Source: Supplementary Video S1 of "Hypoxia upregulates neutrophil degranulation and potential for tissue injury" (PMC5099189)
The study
The authors keep human blood neutrophils for 4 h in ambient air (normoxia) or low oxygen (hypoxia, 0.8% oxygen, 3 kPa), with or without stimulation by GM-CSF and the formylated peptide fMLP. They collect the supernatants and test what these do to airway epithelial cells.

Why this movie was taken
It belongs to the ciliary function tests. Strips of primary normal human bronchial epithelial cells, grown to a ciliated state at an air-liquid interface, were exposed to neutrophil supernatant for 2 h, then moved to a chamber slide and filmed by high-speed video microscopy with a 40x objective. The image is greyscale transmitted light, with no fluorescent marker, in one panel. Recording was at 250-500 frames per second, with at least 512 or 1024 frames captured; playback speed and scale are not given. The file does not say which supernatant (control or stimulated, normoxic or hypoxic) was used here.

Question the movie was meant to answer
How do the cilia beat, in frequency, pattern and coordination along the strip, after exposure to neutrophil supernatant?

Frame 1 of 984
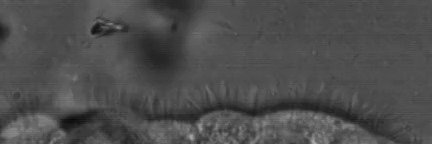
The bronchial epithelium lies edge-on here, so its multiciliated cells hold their cilia up in profile against the fluid. Each such cell typically carries a few hundred cilia, each about 6-7 µm long and built on a 9+2 microtubule axoneme. Dynein arms burn ATP to slide neighbouring doublets, and the axoneme turns that sliding into a stiff forward stroke and a bent recovery stroke, normally around 10 times a second. Neighbouring cilia couple through the fluid and beat slightly out of phase, and the resulting wave moves mucus.

The experiment asks whether products released by neutrophils, such as elastase and other granule proteases, disturb this machinery by slowing the dyneins, stripping cilia or damaging the cells beneath. Which supernatant this strip received is not stated.

After its 2 h exposure, the strip still carries a fringe of separate, mostly upright cilia along much of its edge, so ciliation is at least partly preserved. The apical surfaces bulge into rounded domes over granular cytoplasm, which could reflect stress or simply the cut strip relaxing. The fringe looks sparser toward one end, though focus may contribute. Particles suspended in the fluid may later report flow. One frame cannot show whether the cilia are beating.

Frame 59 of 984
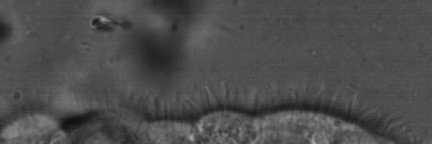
The cilia over the central domes are barely moving, although they remain upright and attached. Individual shafts there, including a few tilted ones, keep almost the same pose throughout. Their neighbours act as a clock: cilia beside the dark fold repeat their posture about every five movie frames and those on the descending shoulder about every seven, so the dome cilia stay still through roughly a dozen cycles at the fold. Their axonemes are therefore probably stalled or making only very small excursions, despite being structurally present.

At the stated camera rates, five frames would mean 50-100 Hz, or half that if each shaft shows twice per beat. Healthy human airway cilia beat at about 11 Hz (PMC4893823), so the movie probably skips camera frames and its frame count does not give elapsed time.

Such patchiness points to a cell-by-cell failure, perhaps of ATP supply or dynein regulation, but damage from cutting the strip could do the same. The clump in the fluid slowly turns and drifts away from the epithelium, and fine debris above the fold moves outward too. Cilia at the fold could be pumping fluid up there, although chamber flow is also possible.

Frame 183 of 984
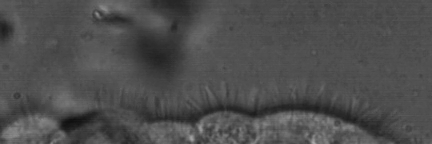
The epithelium keeps its split between moving and stalled cilia. Over the central domes, recognisable shafts, including the same tilted ones, hold nearly identical poses while the cilia beside the fold go through about 25 cycles. This strengthens the case for arrest rather than a pause or a slow beat. The shafts' differing angles suggest they did not all stop at one shared phase, but posture cannot separate low ATP from blocked dynein.

Beside the dark fold and on the cell beyond it, cilia alternate between distinct shafts and a faint haze, and those on the descending shoulder change their lean. Cilia at the fold-side edge of the low cell, between the fold and the domes, also sway, more slowly, about once in eight or nine frames. Their axonemes therefore still seem able to bend, though no travelling wave crosses the domes.

The clump keeps moving outward and toward the domes by about a quarter of a cilium length, without turning back. Fine debris also rises above the fold, while over the larger dome it creeps toward the shoulder. The fluid is therefore moving in a steady direction, if very slowly; cilia at the fold or flow in the chamber could drive it.

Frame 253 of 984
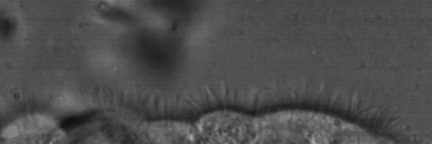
The active cilia at the two flanks are beating repeatedly rather than twitching once. Beside the dark fold, shafts fade and re-emerge about every five movie frames, while those on the descending shoulder switch between splayed and bunched, darker postures about every seven. Their dyneins are therefore probably still driving cyclic bending, although the true frequency and the stroke shape remain unknown.

Over the domes between them, the same upright and tilted shafts keep their poses through about 14 cycles at the fold. Those cilia apparently remain stalled, and motion at the flanks does not spread across them as a wave.

A small particle leaves the tips of the active cilia by the fold and rises nearly half a cilium length, faster than the clump farther out, and other debris above the fold also moves outward. Over the larger dome, debris instead drifts slowly toward the shoulder and toward the surface. The fluid therefore seems to rise over the beating cells and spread across the silent ones. The fold's cilia are a plausible pump, but this weak, mostly outward flow is not the brisk movement along the surface that clearance needs.

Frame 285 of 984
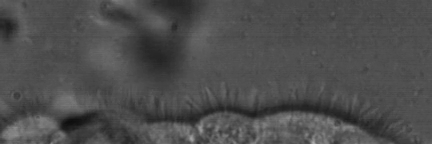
The cilia beside the dark fold go through about six cycles here, so their dyneins are still driving repeated bending and recovery. Upright shafts form, thin to haze and re-form about every five movie frames. Because the movie probably skips camera frames, this rhythm cannot be turned into a true frequency, and it says nothing firm about stroke shape.

Cilia on the descending shoulder alternate between splayed and bunched, darker postures more slowly, about once in seven frames. The two flanks therefore seem to run at different rates, as cells do when each sets its own beat.

The domes between them keep the same recognisable shafts and poses, so cells with a steady rhythm sit beside arrested ones. This favours cell-by-cell failure over uniform slowing. The small particle lifted from the fold's cilia rises about another half cilium length, and debris over the larger dome drifts toward the shoulder, while the clump, losing focus, moves little. Beating at the fold may therefore carry nearby fluid outward, though slowly.

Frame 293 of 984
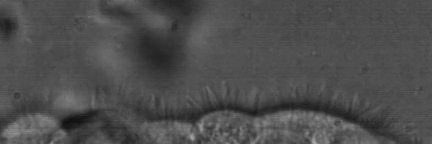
The epithelium stays mosaic, with cilia at both flanks bending while those on the domes hold their poses. Beside the dark fold, the faint fringe sharpens into upright shafts by the end, including a pair near the fold's tip. Over the same interval, the splayed cilia on the descending shoulder lose definition and draw closer to the surface. The two flanks are changing in different ways, which fits cells driving their own axonemes without a shared wave, although focus also affects how sharply shafts show.

These eight movie frames cover only about one and a half cycles at the fold. The unchanged domes therefore add little by themselves, but fit the arrest seen earlier.

The whole specimen also begins to shudder by a few hundredths of a cilium length, the cell bodies moving together. Small shifts here should therefore not be read as ciliary bending unless the shafts change relative to their own cell.

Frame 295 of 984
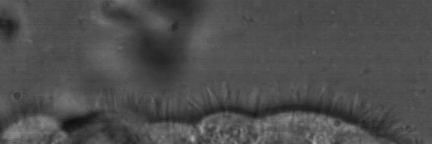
The whole preparation jolts here, and the arrested dome cilia are carried along without bending. The cell surfaces drop toward the tissue side and slip sideways, away from the fold, by less than a tenth of a cilium length. The recognisable shafts, including the tilted one, move with them at much the same angles. The domes, the low cell and the far cell all shift together, and the blurred clump out in the fluid moves the same way. A knock or vibration of the chamber explains this better than recoil from cilia beating on one cell. Shafts that ride through a jolt without flexing look stiff, but the movement is too small to test their stiffness.

At the flanks, posture is still changing within these two frames, a large part of one cycle at the fold. The shafts at the fold's tip soften again, while those on the descending shoulder look more distinct. Such quick changes relative to their own cells fit active bending, but two frames show neither a beat frequency nor a wave crossing the domes.

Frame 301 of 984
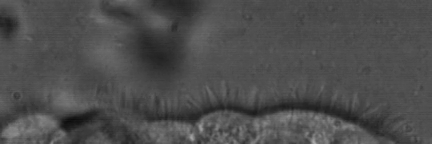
The preparation keeps shaking while the dome cilia stay stiff. The cell surfaces swing back toward the folded end and outward, partly return, then shift again by the last frame, always by less than a tenth of a cilium length, and the familiar dome shafts ride along at nearly the same angles. All the cells move as one body and the clump in the fluid swings with them, so the chamber or stage is probably vibrating. Reaction forces from beating cilia would be expected to move the tissue more than the fluid beyond it.

Beside the fold, shafts sharpen, fade to haze, then re-emerge at its tip within about five frames, matching their established rhythm, while cilia on the descending shoulder also alternate between splayed and gathered. The shaking does not visibly stop either group. The dome cilia show neither a beat nor a visible response to it, which fits arrest rather than a fringe waiting for a small mechanical push.

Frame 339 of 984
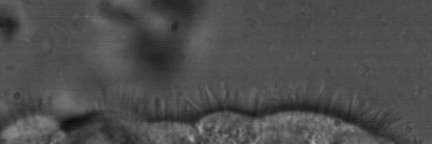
The ciliated cells beside the fold and beyond it keep bending their cilia, but drive little visible transport. On the far cell, shafts emerge from haze, fade, and return as distinct dark shafts by the end. Over the fold, a row of upright shafts forms, thins to haze and re-forms, while cilia on the descending shoulder change their spread. Their dyneins therefore probably still produce repeated bending.

The familiar straight and tilted shafts on the domes keep their poses through about seven cycles at the fold, consistent with continuing arrest. No wave joins the active flanks across them.

The clump barely shifts, but fine debris over the larger dome creeps away from the fold and toward the surface by about a sixth of a cilium length. The flow thus keeps its direction while remaining weak, and it still cannot be separated from drift of the chamber fluid. The round particle just above the far cell stays fixed while the whole specimen shakes, so it is dirt on the optics and says nothing about flow.

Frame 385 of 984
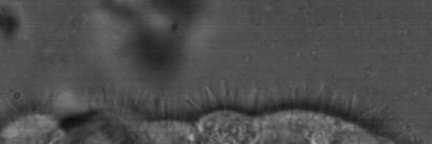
The cilia on the flanking cells keep changing posture while those on the domes stay stalled, so the division between working and arrested cells holds. Beside the fold, a row of shafts fades to haze, a few dark shafts stand out, a fuller row re-forms and then dims again. On the descending shoulder, cilia hold a splayed fan in much of the interval, then lose definition and draw down toward the surface at the end. The two groups do not change in step: the fold repeats about every five movie frames and the shoulder about every seven, consistent with cells driving their own axonemes without a shared wave.

Between them, the same straight and tilted dome shafts remain recognisable. The broad clump hardly moves, but fine debris over the larger dome drifts away from the fold by about a fifth of a cilium length. Flow over the arrested cells is therefore directed but very slow, only a small fraction of a cilium length per cycle at the fold.

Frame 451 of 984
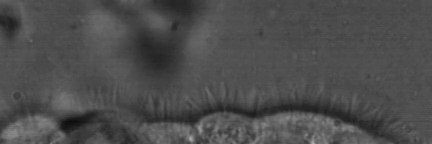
The working cilia beside the fold seem poorly coordinated even with their near neighbours. Several dark shafts stand up there early on, thin to a haze, then one shaft near the fold's tip stands out almost alone before the haze returns and a fuller row re-forms. Adjacent cilia normally differ only slightly in phase, so a lone shaft suggests scattered timing, though others may lie out of focus. On the descending shoulder, the cilia fan out, draw in and fan out again, so their axonemes also still bend.

The dome cilia keep their poses, now through nearly half the movie, which makes a brief pause less likely. Sticky mucus or neutrophil DNA could in principle hold them, but their shafts stand separate with no visible strands across the tips, so failure inside the cells or axonemes still seems more likely. Beating cilia hidden behind these static ones remain possible.

The broad clump stays almost in place, while fine debris over the larger dome creeps toward the shoulder by less than a fifth of a cilium length. Scattered timing at the fold could be one reason why so much beating moves so little fluid.

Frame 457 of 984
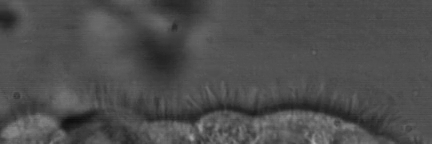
A sudden surge sweeps through the fluid and is probably not made by the cilia. After frame 453, debris across the whole field smears into streaks along the surface and is still streaked at the end. The broad clump jumps about a tenth of a cilium length away from the fold and does not return, while the dark body above the far cell is pushed outward by a similar amount. The tissue itself only shivers. A start this abrupt, felt far from any cilium while the flanks keep their usual beating, fits a knock or pressure pulse in the chamber. The sharp speck that seems to sit in the clump stays fixed, so it is dirt on the optics and should not be used to judge flow.

Beside the fold, an upright row tilts toward the domes, largely fades to haze and then re-forms within these six movie frames, so dynein-driven bending continues there. On the descending shoulder, the fan gathers and loses definition, then spreads again more faintly.

The dome shafts hold their poses through the surge. They neither bend visibly in it nor start to beat, which is consistent with stiff, arrested axonemes.

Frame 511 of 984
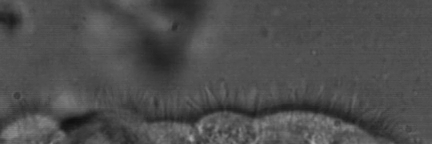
The stalled dome cilia probably do more than fail to help clearance: a standing fringe adds drag, so it would also damp flow made by the working cells on either side. The surge in the fluid dies out within the first few frames, and debris sharpens again while the broad clump stays where the surge left it. Fine debris above the domes and shoulder then returns to its slow creep away from the fold, covering about a tenth of a cilium length. That is too little to call effective clearance, although much of the debris lies too far out for cilia to drive directly.

The flanking cells still bend their cilia. Beside the fold, a shaft row thins to haze, a few dark shafts re-form, and the haze returns, with the familiar cycle of about five frames. On the descending shoulder, cilia gather into a darker tuft, fade, spread and gather again, about every seven frames. The surge changed neither group noticeably.

The dome shafts keep the same poses between them. They stand straight rather than collapsed or shed, so the failure probably affects the dyneins' drive or their regulation more than the axoneme's gross structure; the movie cannot say whether the supernatant caused it.

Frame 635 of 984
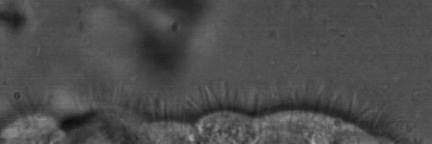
The fluid over the epithelium is creeping rather than being swept along. A small body about half a cilium long comes into view above the far cell, two to three cilium lengths from the surface. It turns from oblique to upright and drifts less than half a cilium length toward the domes. The dark body above it edges the same way and the large clump hardly moves, so this looks like weak bulk drift. Residual beating could drive it, but chamber flow would explain the shared direction as well. The small body could be a ciliary fragment, a bacterium or debris; its shape alone cannot show that cilia are being shed.

The flanking cells still power bending. Beside the fold, shafts emerge from haze, form a row, blur, then stand out sparsely at the end, while the shoulder cilia gather and fan out again. The dome shafts hold their straight and tilted poses throughout, which favours sustained arrest and leaves no continuous beating wave to connect the two flanks.

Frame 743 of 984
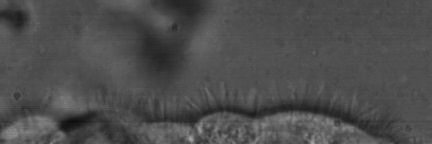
The far cell and the cells beside the fold probably beat independently rather than with the fixed phase lag of a metachronal wave. Their shafts stand out together at first. The fold's row then largely fades to haze while the far cell's shafts stay distinct, both show shafts again, and both have faded by the end. Their rates seem to differ, about one cycle in five frames at the fold and one in six or seven on the far cell, so their timing would naturally wander; the far cell's rhythm is the less certain. The shoulder cilia also change, from an open fan to a lower, more gathered fringe.

Between them, the dome shafts keep their poses and the apical surfaces stay smooth and attached, with no new blebs or shed cells. The arrest therefore looks stable, without visible progressive injury.

The small body above the far cell barely drifts and shrinks to a faint dot, perhaps by turning end-on, and the large clump stays nearly in place. Over the larger dome and shoulder, by contrast, debris moves almost half a cilium length away from the fold and settles slightly toward the surface. The fluid is thus carried in one direction, but the arrested cilia beneath cannot be driving it.

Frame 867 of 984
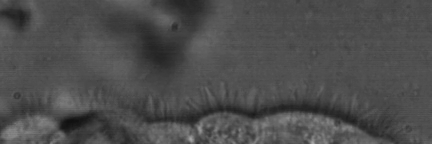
The boundary between working and arrested cilia may lie within the low cell on the dome side of the fold, rather than neatly between cells. Cilia at its fold-side edge start as an even row, vary in contrast, and end as a dark, bunched pair with a gap beside it, repeating about every eight frames, slower than the fold's own cilia. The tilted shafts at its dome-side end stay still, as do the familiar shafts on the two taller domes. Farther along the low cell, motion also shows across the cell body itself, so some of those beating cilia must lie in front of it or behind it. Cilia out of plane could therefore mimic a cell that is half working.

The flanking cells still bend their cilia. The far cell and fold both show shafts early, the fold regains some while the far cell is hazy, and both show them again at the end, which fits loose rather than fixed phase. Shoulder cilia gather, fan out and gather again.

A small body above the far cell turns and drifts only a fraction of a cilium length toward the domes and the surface. Debris over the larger dome is carried nearly half a cilium length toward the shoulder, while the broad clump barely moves. Transport keeps its direction but remains slow.

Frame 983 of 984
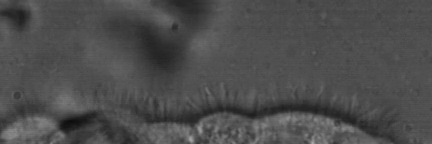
The strip ends as it began, as a mosaic of bending and arrested cilia, with no sign of recovery or of failure spreading. On the low cell beside the fold, the dark bunched pair opens into an even row, bunches again with its gap and finally forms a dense row, still cycling about every eight frames. This steady rhythm, slower than the fold's, strengthens the case that a separate set of cilia is active there, although they could stand behind the cell. The familiar straight and tilted shafts on the two taller domes hold their poses to the end, by now through some 200 cycles at the fold.

Over the fold, shafts rise into a tall row, lean, thin out and re-form, while the far cell's cilia fade to a low haze. Shoulder cilia spread into a dark fan and then lose definition. Dyneins therefore probably still drive bending in these groups, without a shared wave.

The broad clump barely moves, and debris over the larger dome and shoulder creeps about a third of a cilium length away from the fold, so flow is directed but far too slow to look like effective clearance. Without an untreated strip or the supernatant's identity, the movie cannot assign the arrest to neutrophil products, nor give a reliable beat frequency.

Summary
Airway cilia clear mucus when dynein-driven beats stay slightly out of phase with their neighbours, forming a travelling wave. This strip is instead a mosaic. From frame 1 to frame 983, cilia on the two taller domes keep the same straight or tilted poses, with no motion beyond the background once the strip's own shaking is allowed for, so they are probably arrested although still attached. Meanwhile the cilia beside the fold go through some 200 cycles. Cilia on the far cell, on the descending shoulder and at the fold-side edge of the low cell also change posture rhythmically throughout, so their axonemes still bend.

No wave joins the active groups. The fluid circulates very slowly: a particle rises more than one cilium length from the fold's cilia (about frames 219-295), and debris over the larger dome and shoulder creeps away from the fold and toward the surface. Two disturbances come from outside the cells. The whole specimen shakes around frames 269-321, and a surge streaks the debris at frames 455-461. Neither starts the dome cilia. The domes show no new blebs or shedding, and the arrest neither spreads nor recovers.

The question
The movie answers this partly. Pattern and coordination are fairly clear: the dome cilia are static (compare frames 1, 285, 511 and 983), each active group keeps its own rhythm, neighbouring shafts lose step within a fraction of a cilium length, and no metachronal wave crosses between groups. Frequency is answered only in relative terms. The fold repeats about every 5 movie frames, the shoulder about every 7, the low cell's edge about every 8-9, and the far cell, less clearly, every 6-7; faster beats sampled too sparsely could mimic these values. At the stated camera rates 5 frames would mean 50-100 Hz, or half that if shafts show twice per beat, against about 11 Hz in healthy airway cilia (PMC4893823), so camera frames were probably skipped and elapsed time is unknown. Stroke shape is also unresolved. In the paper's other strip most resolvable cilia cycle about every 5-6 frames, but the movies do not say which supernatant either strip received, so the arrest cannot be assigned to neutrophil products, hypoxia or cutting damage.

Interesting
1. Arrested cilia stand straight at differing angles beside active ones. Dynein drive or its regulation may have failed within individual cells while the axonemes stayed intact. I am confident of the arrest, but not of its cause. ATP and calcium imaging, then adding ATP to permeabilised cells, would separate energy loss from dynein damage.

2. The low cell beside the fold may hold both active and static cilia. That would suggest a local cause, such as tethering or axonemal damage, over cell-wide ATP loss. Confidence is low, because part of the motion crosses the cell body and so comes from cilia in another plane. Top-view filming with labelled cell borders, and washing with DNase or a mucolytic, would test this.

3. Fluid rises over the fold and moves away across the arrested domes, yet only by a small fraction of a cilium length per cycle. The fold's cilia may be driving a weak circulation that poor phasing and drag from the static fringe hold back. Confidence is good for the direction and low for the driver, since debris moves faster far from the surface of the domes than near it and chamber flow could do the same. Tracking beads close to the tips, with the beat stopped and restarted, would test it.

